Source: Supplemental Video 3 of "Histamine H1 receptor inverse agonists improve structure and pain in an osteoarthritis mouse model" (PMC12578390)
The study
The authors test cyproheptadine, an antihistamine that binds the histamine H1 receptor, on human joint cells in culture and in a mouse model of osteoarthritis. One part asks how the drug affects calcium inside cartilage cells.

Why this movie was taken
It belongs to a set of live-cell calcium recordings in TC28 cells, a human chondrocyte line. Here the cells receive only DMSO, the vehicle; it is the control for a companion movie in which cells receive cyproheptadine (30 μM). No histamine or thapsigargin is given. Single panel, many cells in one field. Green fluorescence reports the change of intracellular calcium levels (brighter when calcium is higher); the available text does not name the indicator. The movie plays at 50x speed. The frame interval, the total duration, the scale and the moment DMSO is added are not stated, and no clock or scale bar is visible in the first and last frames.

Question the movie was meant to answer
Does intracellular calcium change over time in cells given DMSO alone, and if so, in which cells and when?

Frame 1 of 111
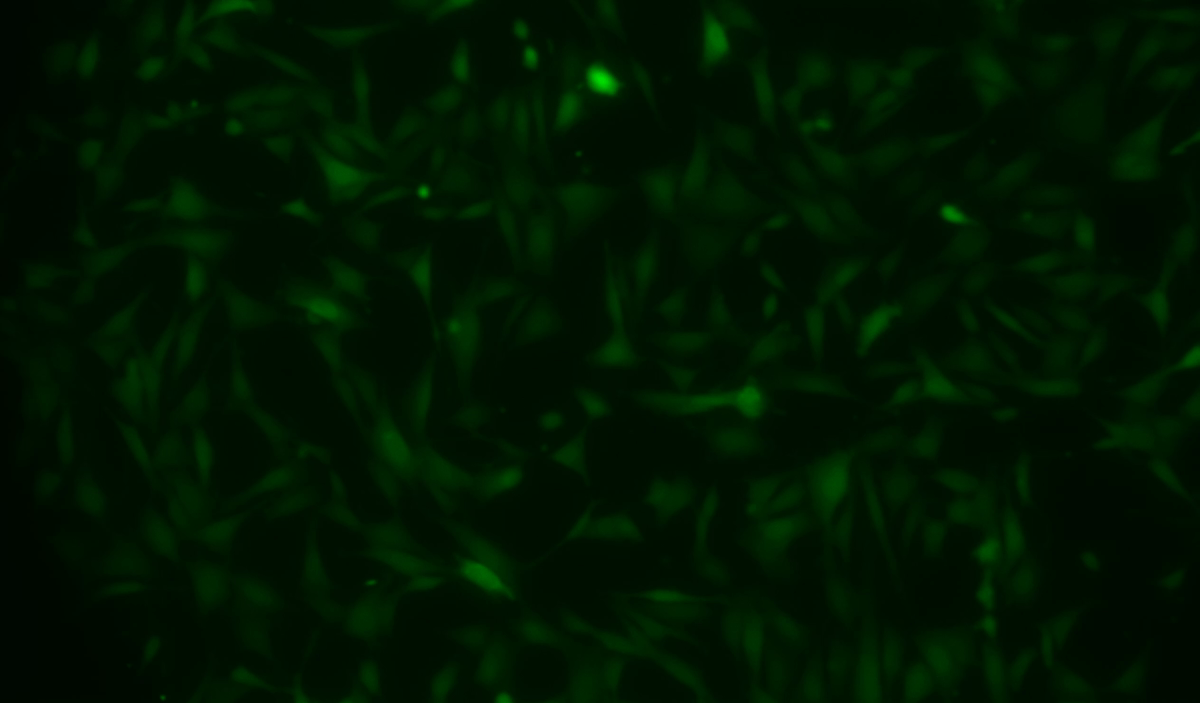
These TC28 chondrocytes are probably at or near resting calcium, since most of the spindle-shaped and polygonal cells in this subconfluent sheet give a dim, diffuse indicator signal. In cells generally, cytosolic calcium is held near 100 nM, thousands of times below the level outside, because SERCA pumps load the endoplasmic reticulum while plasma-membrane pumps and exchangers expel the rest. Calcium rises when IP3 receptors release the store or membrane channels open. The H1 receptor feeds into this through Gq and phospholipase C, which makes IP3, and emptied stores then trigger entry through STIM and Orai.

With no histamine or thapsigargin, nothing here deliberately drives that pathway. The recording asks whether vehicle, medium addition or the cells' own activity moves calcium, which sets the baseline for judging cyproheptadine.

Cells already differ: a handful of compact or rounded ones are much brighter than their spread neighbours. They may hold more calcium, perhaps because they are stressed or caught in a transient, but a thicker cell body or more indicator would look the same. One frame cannot separate these. A real transient should rise and fall within a cell, whereas loading differences should persist. Whether DMSO is already present is unknown.

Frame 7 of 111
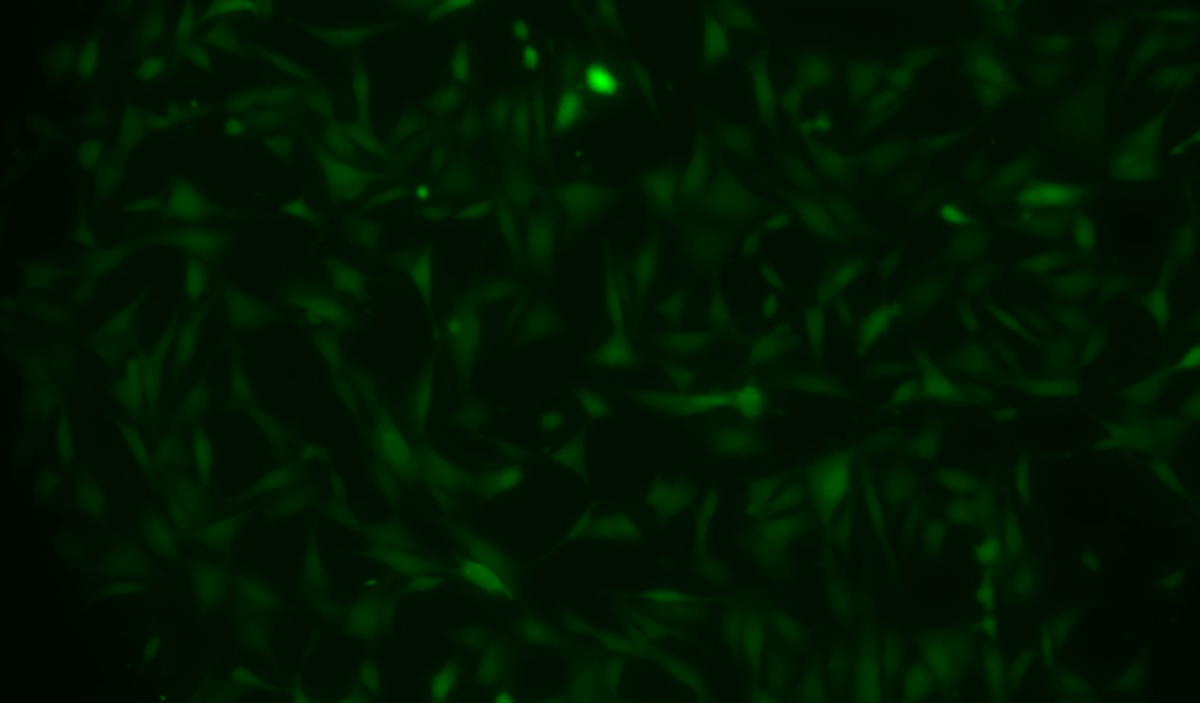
Individual TC28 cells are raising and clearing calcium on their own schedules, with no agonist present. One spread cell near a bright compact cell on the right side climbs from near-background around frame 3, is clearly bright by frames 4 to 5, and stays high at frame 7. A cell at the lower edge and one beside the brightest rounded cell also end brighter. Meanwhile an elongated cell near the upper edge and one left of centre, both bright at the start, fade toward their neighbours' level, as expected when pumps clear a transient that began before recording.

This partly settles the earlier ambiguity: those fading cells were in transients. The brightest compact cells are not constant either. The brightest rounded one gains at least a sixth and the compact one at right loses about a tenth, so part of their signal probably reports calcium on top of dye loading or thickness.

Most cells stay flat, and the rising cell's immediate neighbours do not visibly follow, which argues against a spreading wave. Sporadic IP3-driven store release, perhaps prompted by locally released ATP, is a plausible cause, but channel entry would look similar.

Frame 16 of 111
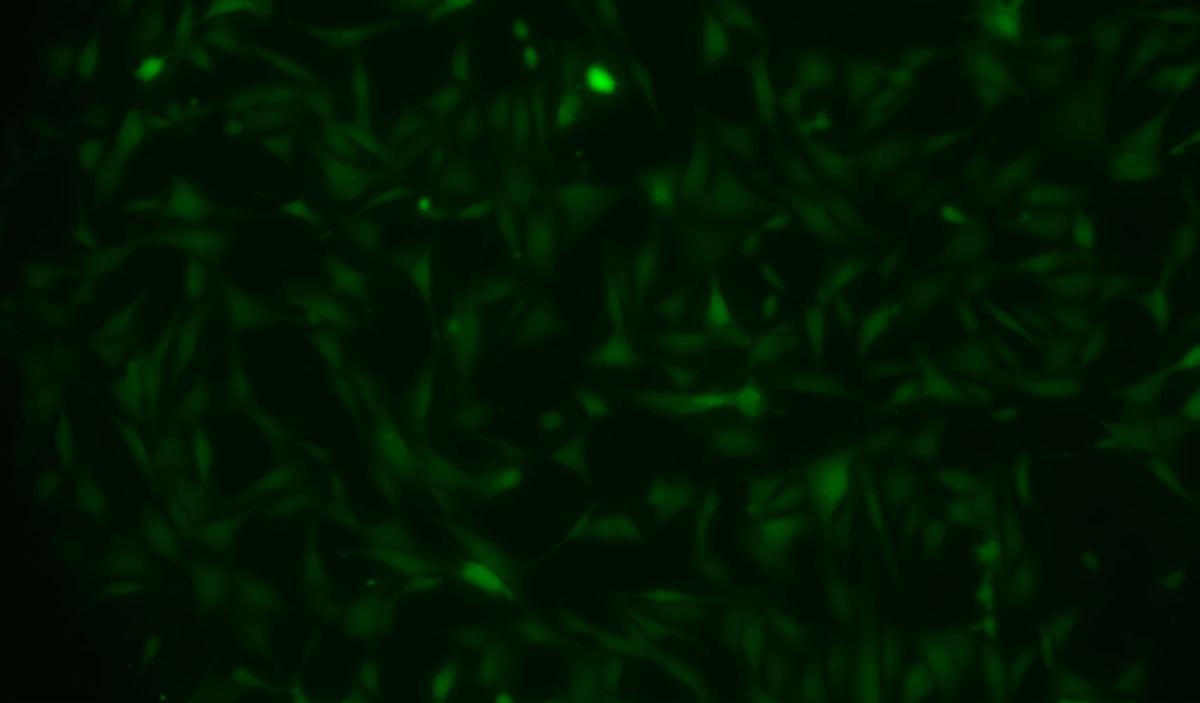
Vehicle probably reaches the TC28 cells in this interval: loose particles shift at about frame 12 and others drift through the field by 13 to 16. In the companion histamine recording, cells also begin responding at 12 to 13, so solution was probably added then. No field-wide calcium rise follows here; the typical cell is only about 5% above its starting level.

Cells keep firing one at a time. The spread cell that rose at 3 to 5 fades toward its neighbours' level by 16; its rise took about three frames and its decay longer, fitting quick channel opening followed by slower pumping. A triangular cell near the centre begins rising at 8 to 9, before the particles move, peaks around 12 to 13 and is still raised at 16. A spindle-shaped upper-left cell peaks by 9 to 10 and then partly fades.

Three widely separated cells do start together at 11 to 12: a compact one at upper left, one at the upper right edge and one at the right edge. Fluid flow is a mechanical stimulus for chondrocytes (PMC3555952), so the addition may have prompted them, but onsets were already scattered beforehand and so small a cluster could be chance. The brightest rounded cell peaks and begins to dim, and the compact cell at right keeps fading.

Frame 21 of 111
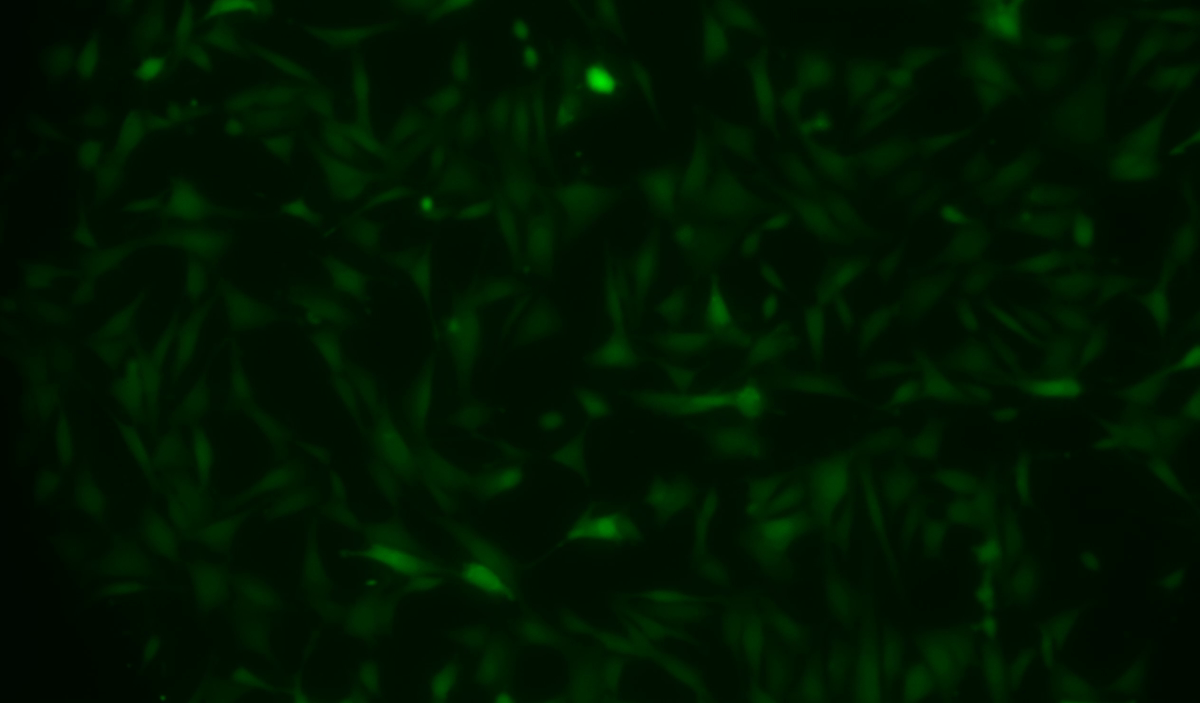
Three more TC28 cells start calcium rises while others finish theirs, so activity after the probable addition of vehicle stays sporadic and cell-by-cell. An elongated cell on the right brightens by frame 20 and holds at 21. In the lower half, a spread cell and a spindle-shaped cell, on either side of a steadily bright cell, brighten almost together, mostly between frames 20 and 21. The spread cell is brightest over its thick centre, where the nucleus probably lies. Greater depth or nuclear calcium could explain that, so it does not mark the release site.

The near-coincidence of this pair could reflect shared ATP or gap-junction coupling, but the cell between them shows no clear change and chance remains possible.

Clearance differs between cells. The compact upper-left cell has lost more than half of its rise by 21, whereas the cell at the upper right edge, which began at the same time, still holds its full level. That contrast suggests continued release or entry in the second cell, or weaker pumping. A broad cell at lower right declines gradually, and the central triangular cell remains raised, so its elevation is prolonged. A small bright body crossing a cell above centre is a drifting particle, not a transient.

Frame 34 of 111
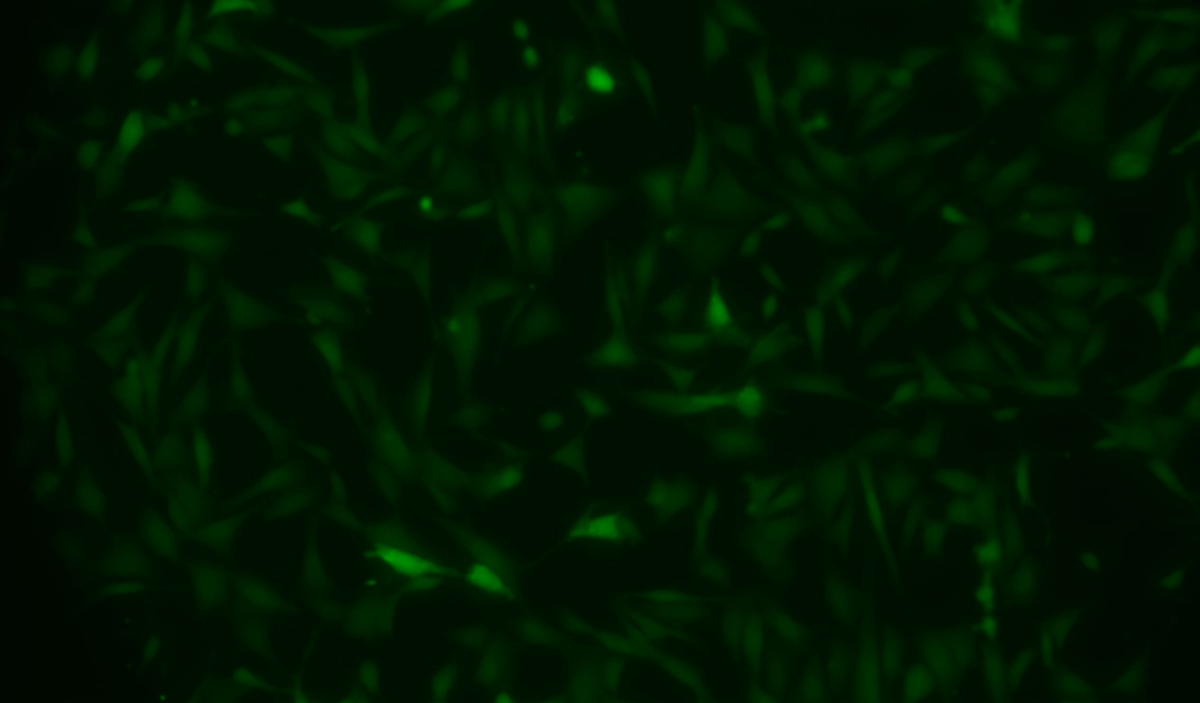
TC28 cells continue sporadic calcium signalling under vehicle, and the length of an episode now clearly differs between cells. The spindle-shaped cell in the lower half climbs steeply to about frame 23, peaks near 30 and has only begun to fall at 34; its spread partner also remains raised. A broad cell just below the spindle brightens around 25 to 27 and is back near baseline by 32 to 34. The elongated cell on the right is mostly recovered by about 27 to 29. The central triangular cell, still raised, steps up again at 33 to 34, so something renews its supply of calcium rather than pumps simply failing to finish one pulse.

Brief episodes fit a pulse of store release cleared by pumps. Sustained ones probably need continued IP3 production or calcium entry, perhaps through Orai, which this movie cannot distinguish.

The broad cell rises after its spindle neighbour, so ATP or gap-junction signalling is possible, but the bright cell alongside stays steady and nothing spreads further. The upper-left spindle cell that peaked at 9 to 10 rises a second time from about 26, so a cell can fire, recover and fire again. A thin cell at lower right brightens by 30. Most cells remain flat, so there is still no collective response.

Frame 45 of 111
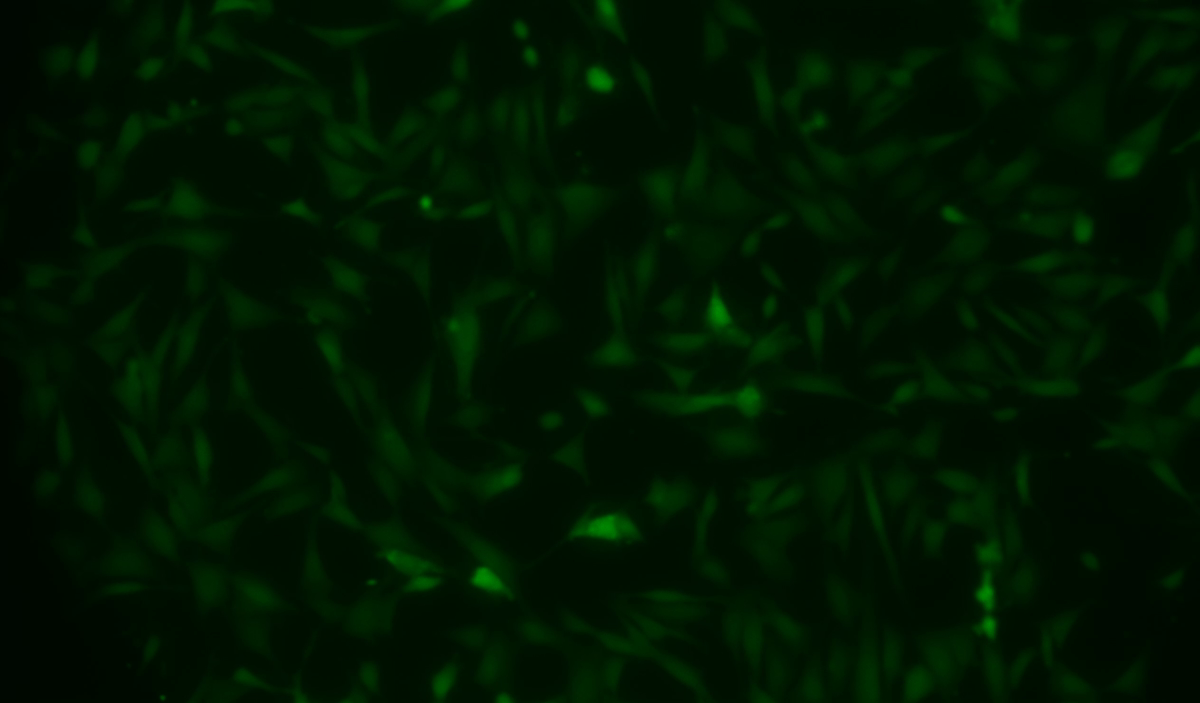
The spindle-shaped TC28 cell in the lower half is ending its long calcium elevation. Its signal falls smoothly from a peak near frame 30, has lost half of its rise by about 40 and is about a quarter of the way above baseline at 45. A smooth decline probably means release or entry has stopped while pumps keep extruding calcium. Its spread partner instead brightens further, by about a quarter, peaking around 43. Their near-simultaneous onset therefore did not lead to a shared recovery, which weakens tight gap-junction coupling but leaves a common ATP trigger possible. The bright cell between them draws in, its bright area about a quarter smaller by 40 than at 21, so its steady brightness hides a change of shape.

Several cells fire again. The elongated cell on the right, which first fired at 20, gives a second pulse at 38 to 39, the lower-edge cell seen at frame 7 repeats at about 39 to 40, and the upper-left spindle peaks again at 36 and recovers. Refilled stores would allow this. A cell left of centre flashes near 36 and soon fades, a tall one there climbs gradually from about 39, an upper-edge cell jumps at 39 to 40, and a cluster of compact cells at lower right brightens.

The brightest rounded cell, dimming since about 25, has lost roughly half its signal; falling calcium, bleaching or dye loss could explain this.

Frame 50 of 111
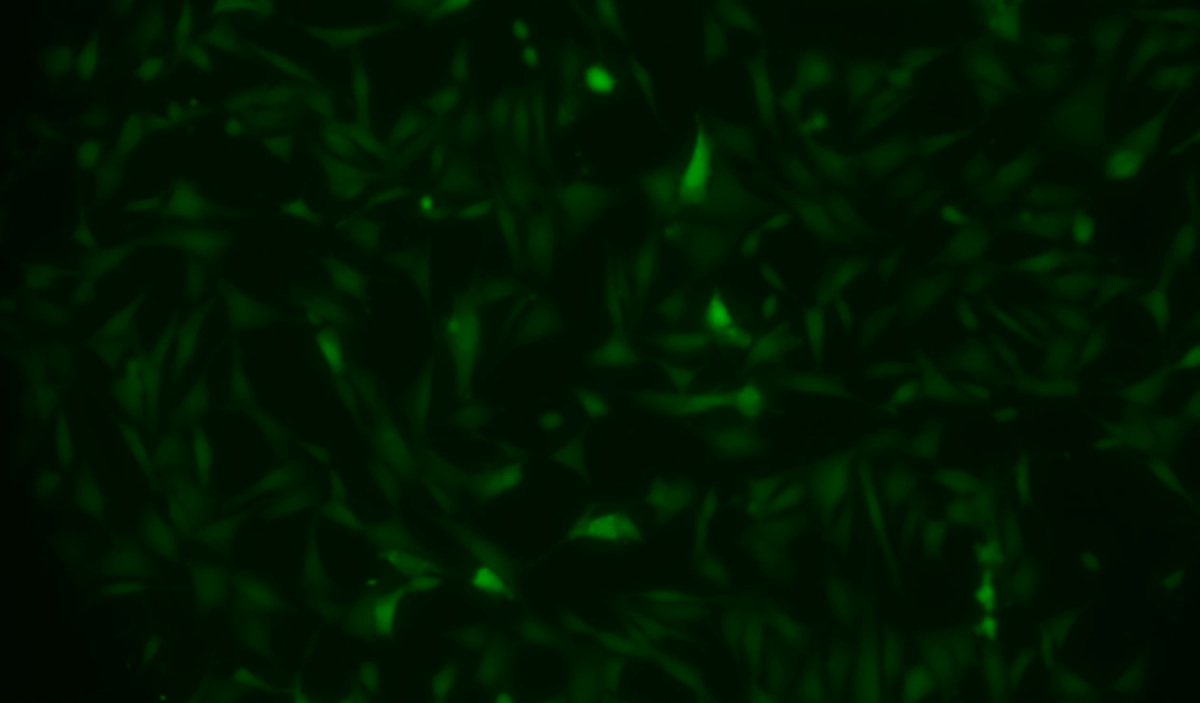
TC28 cells keep starting calcium rises one by one while others recover. A tapered cell above centre rises fastest, from dim at frame 46 to clearly bright at 47, and is near its plateau by 48 to 49. Its whole body brightens while its immediate neighbours stay dim. This suggests that release, once started, spreads through the cytosol faster than the frame interval, probably because calcium sensitises IP3 receptors to open further, although rapid channel entry would look similar.

The broad cell below the spindle, which fired at 25 to 27 and recovered, fires again at 47 to 50. Both pulses rise within about two frames, as expected if its stores had refilled in between. The spindle keeps recovering and does not rise with it, so the two cells are not locked together. The brightest rounded cell, after its long fall, jumps by more than half at about 50; bleaching or dye loss alone cannot do that, so its signal does report calcium. An elongated cell farther up on the left also steps up at 48 to 50 after a slow climb.

The upper-edge cell that was bright at 45 has largely recovered by 50, a short episode. The central triangular cell climbs to its highest level yet, a lobe touching its base brightens with it, and its pointed end begins to shorten, which may be the first sign of contraction or injury.

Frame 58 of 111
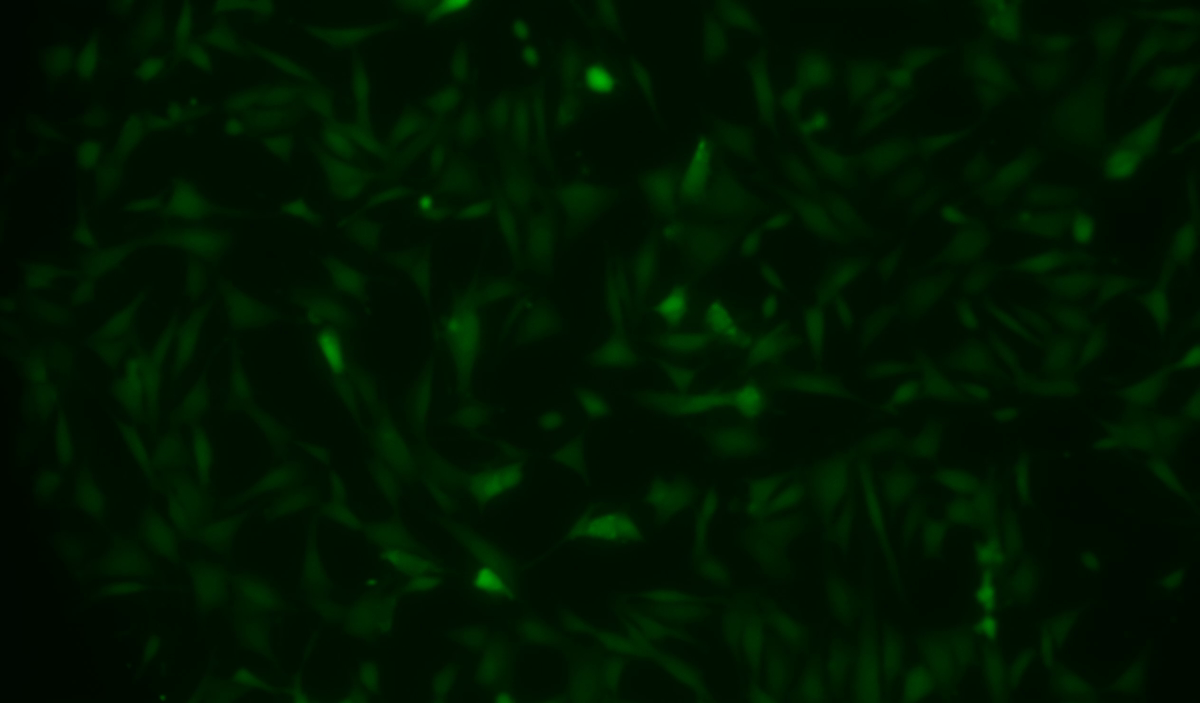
The tapered TC28 cell above centre is clearing its calcium and contracting. Its signal, which rose within about two frames, falls from frame 50 and is still incomplete at 58, fitting fast channel opening followed by slower pumping. Over the same frames its narrow tail is pulled in and the cell shortens by about a quarter, leaving a bright point where the tail was, probably because the cell is thicker there. Calcium-driven actomyosin contraction would do this, though loss of tail adhesion could too. The large spread cell just below it shows a small rise at 51 to 54, so a weak local signal may have passed between them.

The central triangular cell, raised since about frame 11, dims from 50, but not as a healthy recovery: its pointed end retracts, the body becomes compact and its signal turns patchy by 58. Injury with leaking dye fits better than pumping. The cell just to its left starts at 54 to 55 and is bright by 57, as this happens. ATP from a failing neighbour could trigger that, but one case may be coincidence.

The broad lower cell's second pulse is nearly over by about 55. The elongated cell on the left climbs further, and an upper-edge cell with weaker rises before is bright by 58; it is not the upper-edge cell that recovered by 50. The brightest rounded cell is again falling after a peak at about 52 to 53. Most cells remain flat.

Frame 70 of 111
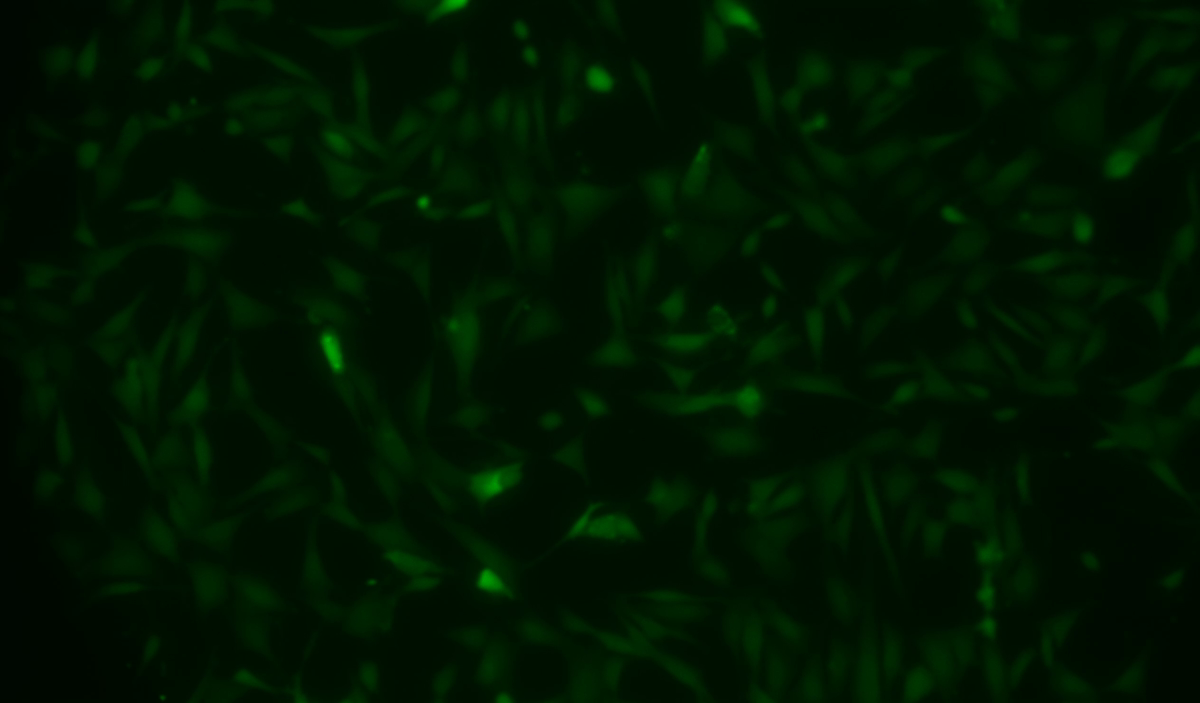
The central triangular TC28 cell is failing rather than recovering. Its diffuse signal drains away between frames 58 and 70, its basal lobe disappears with it, and what remains is a thin, broken outline with a few bright points around a dark centre. Diffuse cytosolic dye lost together with cell shape points to a leaking plasma membrane, probably death after prolonged high calcium, although earlier damage could itself have raised the calcium. The left neighbour that fired at 55 to 57 recovers, mostly between 62 and 70, while the spindle-shaped cell just below the remnant brightens slowly. ATP or other contents released from the dying cell could act on it, but nothing here reports that.

Elsewhere repeat firing continues. A broad cell in the lower half, just above the compact bright one, peaks at frame 60, fades through 64 to 68, then rises sharply again by 70. The spindle-shaped lower-left cell fires a second time at 59 to 62, overlapping the broad cell's first pulse but not joining its second, so their timing is not locked. These cycles fit store release, IP3-receptor inactivation and refilling by SERCA, although intermittent entry is possible.

A separate upper-edge cell fires by 68 to 70, and a narrow strip along the lower spread cell's flank brightens, probably a thin adjoining cell or process. The elongated cell on the left stays high. Most cells remain quiet.

